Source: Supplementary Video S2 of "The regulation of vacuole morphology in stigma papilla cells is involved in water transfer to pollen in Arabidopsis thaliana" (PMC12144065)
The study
The authors film vacuoles in living stigma papilla cells of Arabidopsis thaliana, the elongated cells on the stigma that receive pollen and supply it with water, and ask whether vacuole shape and movement have a role in water transfer.

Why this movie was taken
It is the pollinated case in the basic description of wild-type (Col-0) vacuoles, a companion to a movie of unpollinated cells. No drug is used. Green is GFP targeted to the tonoplast, the membrane around the vacuole (35Spro-TTS::GFP), so vacuole interiors look dark. Magenta is pollen expressing a plasma membrane protein fused to mCherry (UBQ10pro-PIP2a::mCherry), applied by hand. Single view, laser-scanning confocal, 40x oil objective, probably one medial optical slice of three taken 2 µm apart. Papilla tips should point to the top, as in the paper's figures. Imaging began 3 min after pollination, with 60 frames 10 s apart; the printed clock runs from 0 to 590 s from the start of imaging. Scale bar 10 µm.

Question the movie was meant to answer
How do the vacuoles of a papilla cell look and behave in the minutes after pollination?

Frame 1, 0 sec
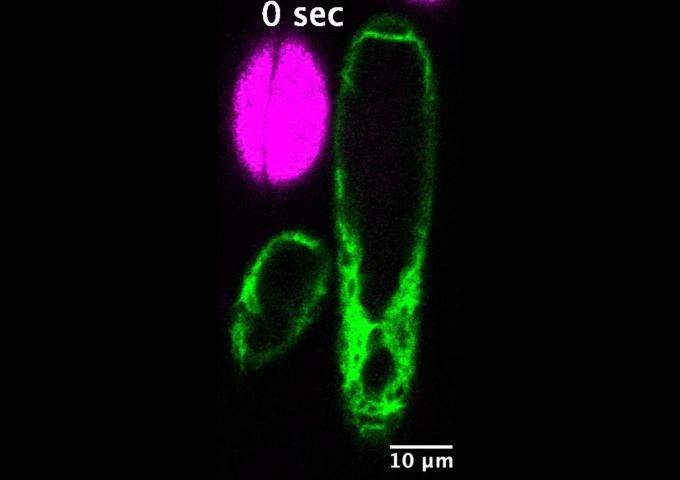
A stigma papilla is a single elongated cell that captures a dry pollen grain and supplies the water it needs to hydrate and germinate. Its main water store is the vacuole, separated by the tonoplast from a thin layer of cytoplasm. Water bound for the grain must leave through the cytoplasm, plasma membrane and wall, so the experiment asks whether the vacuole changes shape or moves once a grain is attached.

About 3 min after pollination, this papilla holds one large vacuole filling most of its upper two-thirds. The tonoplast lies close to the cell edge along the flanks, leaving little cytoplasm there. It crosses below the tip and, more faintly, also lines the dome above, so the tip probably holds a small vacuolar lobe or compartment and not just cytoplasm. Toward the base, the tonoplast is folded into a dense mesh around many small lumens, either separate vacuoles or sections through a connected network. The larger dark oval among them could be another vacuole or the nucleus, since both would exclude this marker.

The grain lies against the upper flank, still elongated (about 15 by 23 µm, length/width about 1.5) and furrowed. Mature dry grains are nearly twice as long as wide and round up as they take in water (PMC7210763), so this one has probably begun to hydrate. Its PIP2a-mCherry signal is too saturated to resolve its plasma membrane. Beside it, the tonoplast shows no obvious bulge or recruitment, only a small fold slightly nearer the tip.

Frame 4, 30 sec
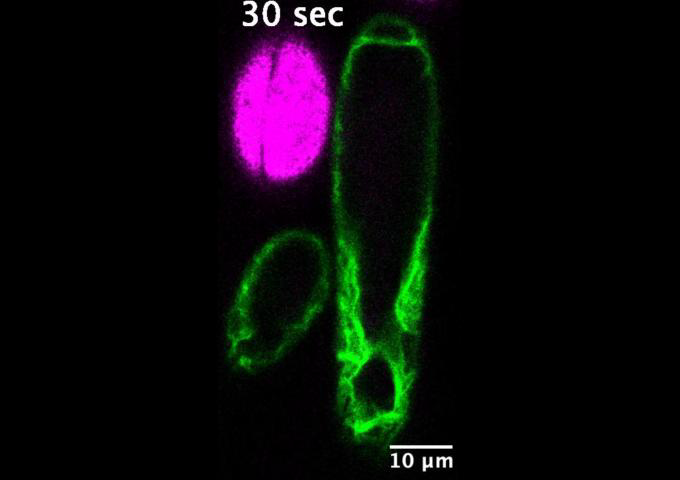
The papilla is continuously remodelling its tonoplast, most obviously near the base, where the membrane mesh rearranges within each 10 s step. By 30 s a dark pocket beside the large vacuole has opened and shifted, and the folds on that side have drawn up into a compact bundle. Actin-myosin streaming, which moves vacuoles in other plant cells, is probably pulling on these membranes. The cell's outline in the slice also widens by about 0.5 µm, so a slight focus shift may exaggerate the change. The basal dark oval persists and becomes wider and more sharply outlined; it could still be vacuole or nucleus.

At the tip, a dark lumen now shows clearly between the dome and the crossing membrane, as expected for a small vacuolar compartment, or a lobe connected out of plane.

Beside the grain, the small fold has smoothed into a slight thickening of a flat tonoplast. The grain has begun to round, its length/width falling from 1.48 to 1.41 in 30 s, probably as it hydrates. The neighbouring papilla, with no grain evident on it, also rearranges its tonoplast, so this motion need not be a response to pollen.

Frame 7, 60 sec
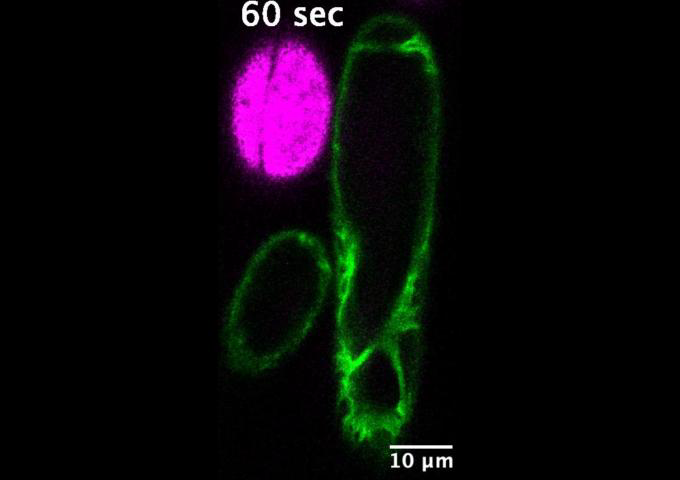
The papilla is unfolding its basal tonoplast mesh, and the large vacuole now occupies some of the space the folds held. On the grain-side flank the thick network thins from the base upward, mostly by 50 s, leaving a short looped fold higher up and a nearly single membrane below it. The opposite bundle loosens more gradually, and much folded membrane remains at the base. Membrane probably moves between folds and the smooth vacuole surface, or out of this slice. The cell's own outline is still widening in the slice, so the larger profile does not prove that the vacuole gained volume.

A short, bright, straight membrane now separates the large vacuole from the basal dark oval, perhaps two tonoplasts pressed together. The oval has broadened from about 6.5 to 7.5 µm and become angular, which leans toward a vacuole, though a nucleus squeezed between vacuoles is still possible.

At the tip, the crossing membrane gathers into a fold at the corner away from the grain. Tonoplast beside the grain stays flat. The grain keeps rounding, its length/width falling to 1.35 as it shortens and widens, which fits continued hydration. The neighbouring papilla also loses its basal folds, so smoothing is not specific to the pollinated cell.

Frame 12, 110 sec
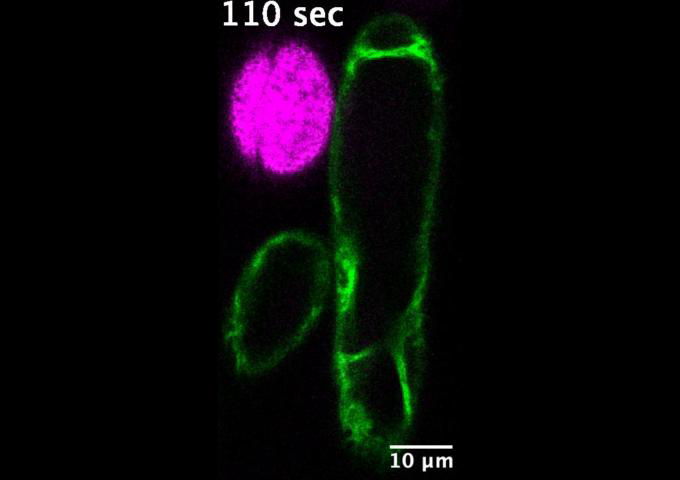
The papilla is opening its basal partition, so the large vacuole and the basal compartment now appear to share one lumen. The membrane between them fades near its middle from 80 s, and by 110 s its grain-side part remains as a short stub that has swung from oblique to nearly transverse. This makes the basal "oval" much more likely a vacuole than a nucleus. Fusion could produce the opening, but so could membrane tilting out of the slice around an existing connection. Meanwhile the basal mesh gathers against the grain-side flank, the opposite bundle keeps thinning, and a bright membrane still bounds the basal compartment on that side.

At the tip, the fold spreads into a bright band across the cell and sits about 1 µm closer to the base, so tonoplast is gathering there while the base clears.

The grain continues to round, to about 16.5 by 20 µm (length/width from 1.35 to 1.23), and its furrow fades after 90 s. Steady shortening with widening fits hydration, although tilting could contribute. Tonoplast beside it thickens briefly at 90-100 s but stays flat against the flank, so the remodelling is not concentrated at the contact.

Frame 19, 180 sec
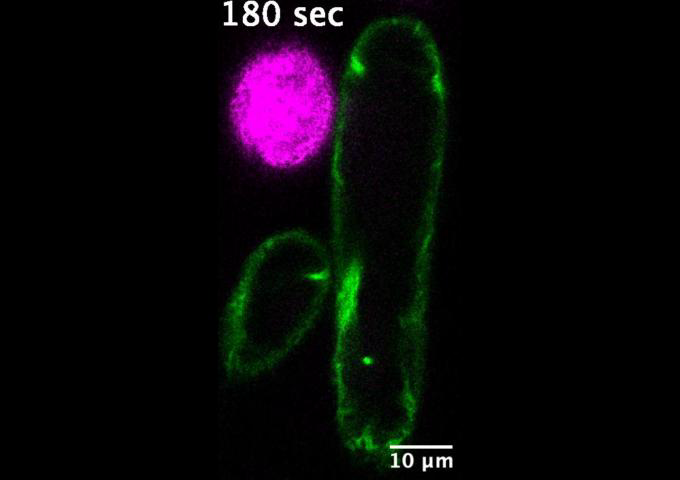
The papilla is now losing both partitions from this slice, leaving one nearly continuous vacuolar lumen from tip to base. The basal stub shortens, thickens at its free end by 160 s, then by 170 s becomes a lone bright spot about 4.5 µm from the flank. The spot is probably a transvacuolar strand seen end-on, the partition's surviving rim, though a detached vesicle is possible. Most of the basal mesh has now left the slice.

At the tip, the band thins from 120 s, partly returns at 160 s and nearly clears by 180 s, leaving bright corners. Such coming and going suggests a lobe joined to the main vacuole, with a membrane moving through the slice, more than one-off fusion.

On the grain-side flank, the looped folds pack into a compact spindle, slightly nearer the base. The neighbour also grows a tonoplast spur into its lumen, clear by 150 s.

The grain's furrow is lost by about 140 s, when its rounding also levels off: length/width falls to about 1.16 and then holds. Its outline at 180 s is about 16 by 19 µm. This fits hydration slowing after an early fast phase, but over this interval it shortened without a net gain in width, so tilt or a shifting slice may contribute. The adjoining tonoplast stays flat.

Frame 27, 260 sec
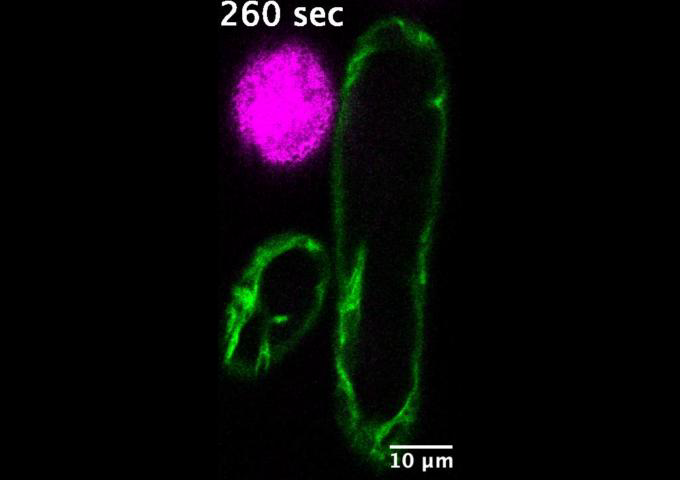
Both papillae keep remodelling their tonoplast, and the neighbour, with no grain evident, now changes most, again arguing against a pollen-specific response. The neighbour's spur thickens until 210 s, stretches to a thin neck by 220 s, then leaves a bright spot in the lumen that moves about 4 µm toward the base from 230 to 260 s. This is probably a transvacuolar strand cut across as it sweeps sideways, though a detached vesicle remains possible. From 240 s, that cell also builds folds on its outer flank and base.

In the pollinated papilla, the lone basal spot becomes a short rod near the flank at 190 s and is gone by 200 s, which favours a strand over a vesicle. The tip partition reappears as a thin, nearly complete line at 210 s and is gone by 230 s, supporting a membrane passing through the slice rather than one-off fusion. The flank spindle loosens into loops whose trailing part moves toward the base at roughly 0.15-0.2 µm/s. At the base, folds enclose a small round lumen by 230 s, which narrows to a slit by 260 s, leaving the main vacuole tapered.

The grain shows no further rounding, at about 15.5 by 18 µm, and the adjoining tonoplast remains flat.

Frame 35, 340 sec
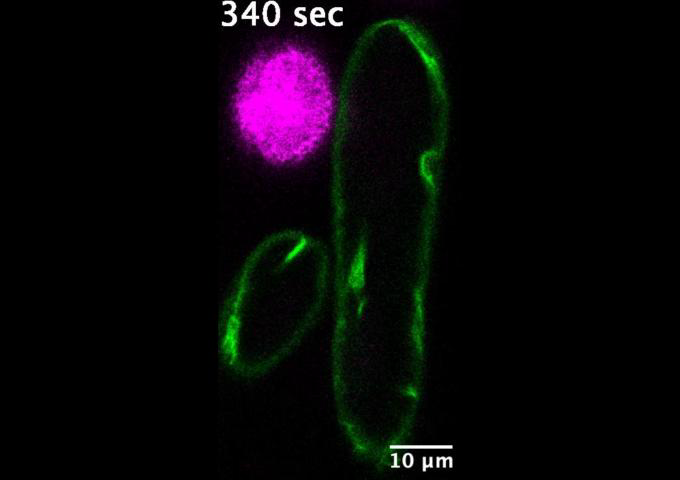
Both papillae have folded most of their tonoplast back against the cell edge, leaving one nearly open lumen in this slice. In the neighbour, the bright spot stretches into a line by 270 s and joins the partition around its small basal lumen by 290 s, favouring a strand or sheet over a detached vesicle. That partition is gone by 300 s, leaving a spur, then a rod attached at the tip side.

In the pollinated papilla, the loops sliding down the grain-side flank end in a small rounded fold near the base at 280 s, and flatten into that flank by 300 s. The slit-like basal lumen opens by 290 s and the basal taper clears. The spindle ends separated from the flank in this slice, probably still attached out of plane.

Opposite the grain, a tonoplast notch travels about 10 µm toward the base in 80 s (0.13 µm/s), growing into a cup. Streaming cytoplasm probably carries it, perhaps with an unlabelled organelle inside. The grain keeps its shape, and the tonoplast beside it stays thin and flat.

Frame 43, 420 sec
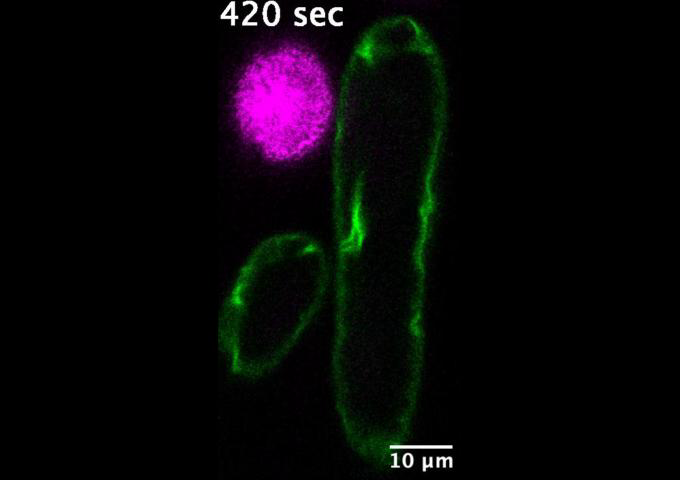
The pollinated papilla rebuilds a tip partition, showing again that its open lumen was temporary. By 370 s the tonoplast thickening at the tip has become an oblique membrane nearly 20 µm long, setting off a lobe on the side away from the grain. Its upper end then shifts toward the grain side. By 410 s it has gathered into a transverse band trailing a beaded thread, and by 420 s the thread is gone, leaving a faint crossing with bright corners. This is probably a sheet swept through a connected vacuole, rather than repeated fission and fusion.

The cup moves another 5 µm or so toward the base by 380 s, then flattens into wavy folds, while the spindle climbs about 7 µm tipward. Opposite directions on the two flanks fit cytoplasmic streaming and cannot be simple sample drift. The spindle gains a foot on the flank by 410 s, supporting its suspected attachment.

The neighbour's rod lengthens at 350 s, then vanishes by 360 s as flank folds bulge inward and later disperse. The grain keeps its rounded shape, although its profile narrows slightly, probably because the slice is leaving its widest plane. The tonoplast at its contact stays flat.

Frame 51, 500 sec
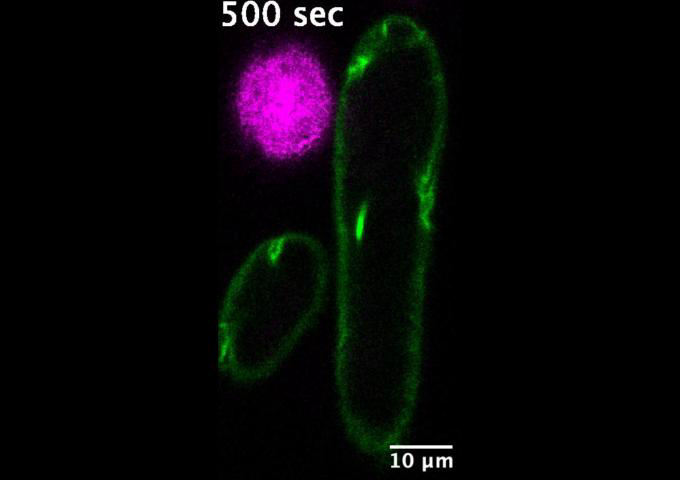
The pollinated papilla is disconnecting its flank spindle within this slice. At 460 s the spindle opens into a narrow loop about 1 µm wide, so it is at least partly two tonoplasts lying close together, probably a transvacuolar strand or sheet with cytoplasm between them. Its foot lets go by 470 s and flattens into the flank by 490 s, leaving a free rod 6-8 µm long. True detachment is possible, but the rod barely drifts, so it is probably still anchored out of plane.

On the opposite flank, the lowest folds move about 8 µm tipward from 440 to 480 s (0.2 µm/s), while a new looped pocket above them bulges from 460 s and slips toward the base. Folds on one flank therefore converge, so transport there is not a single one-way stream. The tip partition is gone by 450 s, leaving its fold on the grain-side shoulder, and folds gather there again by 490 s, repeating the earlier cycle. The neighbour likewise smooths by 470 s, then grows a looped fold.

The grain keeps its shape but its profile narrows further, probably as the slice moves off its widest plane. Tonoplast at its contact stays flat; the shoulder folds lie about 7 µm tipward.

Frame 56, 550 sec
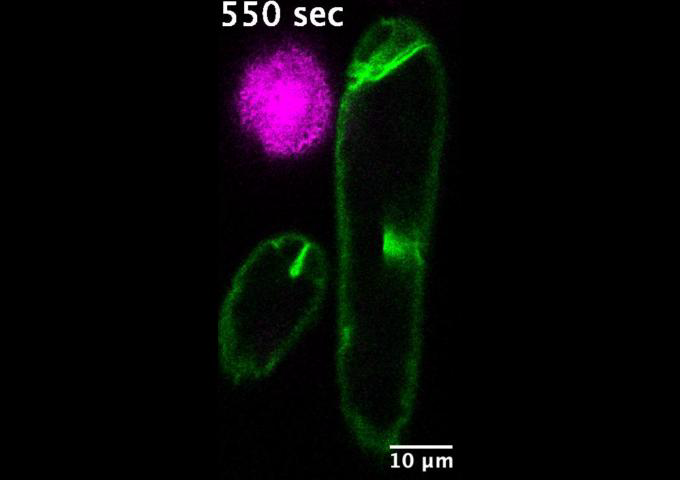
The pollinated papilla reconnects its free rod to the opposite flank, which supports an anchored strand or sheet over a detached vesicle. The rod swings away from the grain-side flank, and its tipward end extends faintly toward the opposite pocket by 520 s. By 530 s they form a continuous arch, with a narrow loop still visible in the rod, as expected for paired tonoplasts. By 540 s this becomes a hazy patch about 6 µm wide with a sharp free edge, probably a transvacuolar sheet turned partly face-on to the slice.

At the tip, the shoulder fold grows into a hook at 510 s and shrinks to a knob by 530 s. Within the next 10 s an oblique partition about 14 µm long crosses the cell, too abruptly for gradual assembly and more like a sheet sweeping into the slice.

The neighbour's looped fold narrows into a stalked spur about 5 µm long, so comparable remodelling continues there. The grain stays rounded in a slowly narrowing profile. Shoulder folds now reach within about 3 µm of its contact, but the tonoplast there stays flat.

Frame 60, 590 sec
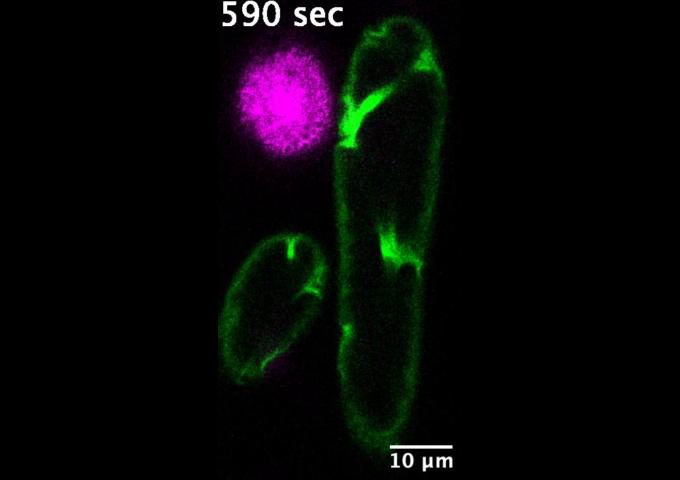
The pollinated papilla now carries a large mass of folded tonoplast into the flank beside the grain, ending the long period when membrane there stayed flat. The shoulder folds enter this stretch by 560 s, compact by 570 s and slide about 9 µm toward the base in 40 s (roughly 0.2 µm/s). They arrive along the flank from the tip, so streaming probably delivers them; one late passage cannot show recruitment by pollen.

Above them, a second membrane links the fold to the tip dome by 560 s, then withdraws as the oblique partition breaks in this slice by 590 s, so the tip lobe opens again. At 560 s the mid-cell sheet sends a thin strand about 8 µm toward the shoulder. Only a spot near the shoulder remains at 570 s, as expected for a transvacuolar strand crossing the slice. The sheet then narrows onto a stalk from the opposite flank.

The neighbour's spur joins its flank by 560-570 s and a new spur forms at its tip, so remodelling remains shared. The grain stays rounded and shows no tube in this slice. Its profile has narrowed to about 14 by 15 µm, which is unlikely to be real shrinkage of a hydrating grain and more likely means the slice now cuts away from its widest plane.

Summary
A stigma papilla stores most of its water in its vacuole, enclosed by the tonoplast. Water bound for a grain must pass through the cytoplasm, plasma membrane and wall. At 0 s the pollinated papilla held one large vacuole, a dense basal tonoplast mesh and a partition near the tip. The mesh began unfolding within the first minute and had mostly left the slice by 180 s, while the basal partition opened between 80 and 170 s, leaving a nearly continuous lumen. Remodelling then continued: tip partitions came and went, folds travelled both ways along both flanks (200–590 s), and a spindle became a rod that joined the far flank (530 s). These structures are probably sheets and strands within a connected vacuole, moved by cytoplasmic streaming. The grain rounded from the first frames, its length/width falling from 1.48 to 1.16 by 140 s and then levelling, which fits an early fast phase of hydration. Its profile area fell by about 40% over the movie. Hydrating grains gain volume (PMC7210763), so the slice probably drifted off the grain's widest plane. The papilla's outline also widened, then narrowed.

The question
The movie answers this partly. It shows clearly that the papilla's vacuole stays large and highly dynamic from about 3 to 13 min after pollination, changing from mesh-rich to more open, with transient partitions and strands (0, 110, 260, 500 and 590 s). Tonoplast beside the grain stayed flat, apart from a brief thickening at 90–100 s, until folds slid there at 560–590 s, so sustained recruitment is not seen. The neighbour remodelled similarly, although a faint mCherry trace at its lower edge by 590 s means a grain out of plane cannot be excluded. The papilla in the companion unpollinated movie also remodels continuously and opens and closes partitions, so motion itself does not need pollen. One papilla in one drifting slice, without its pre-pollination state, cannot show that pollen caused these changes, that vacuole volume changed, or that movement aids water transfer.

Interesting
1. The pollinated papilla never rebuilt its dense basal mesh in this slice, whereas the single unpollinated papilla lost internal membrane by about 200 s and regained it after 360 s. Pollination could favour a simpler vacuole, but one cell each, handling and focus drift could also explain it. Confidence is high that the mesh left the slice, low on cause. Filming z-stacks from before pollination, with mock-touched controls, would separate these.

2. The tip partition recurred at 0–160 s, 200–220 s, 370–430 s and 540–580 s. A mobile sheet in a connected vacuole is moderately likely; repeated fission and fusion is less so. GFP dimerisation has been proposed to stick paired tonoplasts together (PMC4411111), so the brightest rods could be partly stabilised by the marker. Fast volumetric imaging, photobleaching a soluble lumen marker in the tip lobe, and a monomeric GFP would test this.

3. Folds moved at about 0.1–0.2 µm/s, with both directions seen on each flank and sometimes at once. In tobacco leaf cells, Golgi, mitochondria and peroxisomes average 0.6–1.5 µm/s (PMC4591342), so the folds may be tethered or dragged. Confidence is moderate for active transport, low for mechanism. Imaging actin together with tonoplast, with latrunculin or myosin XI mutants, would test it, and measuring grain hydration alongside would test any role in water supply.

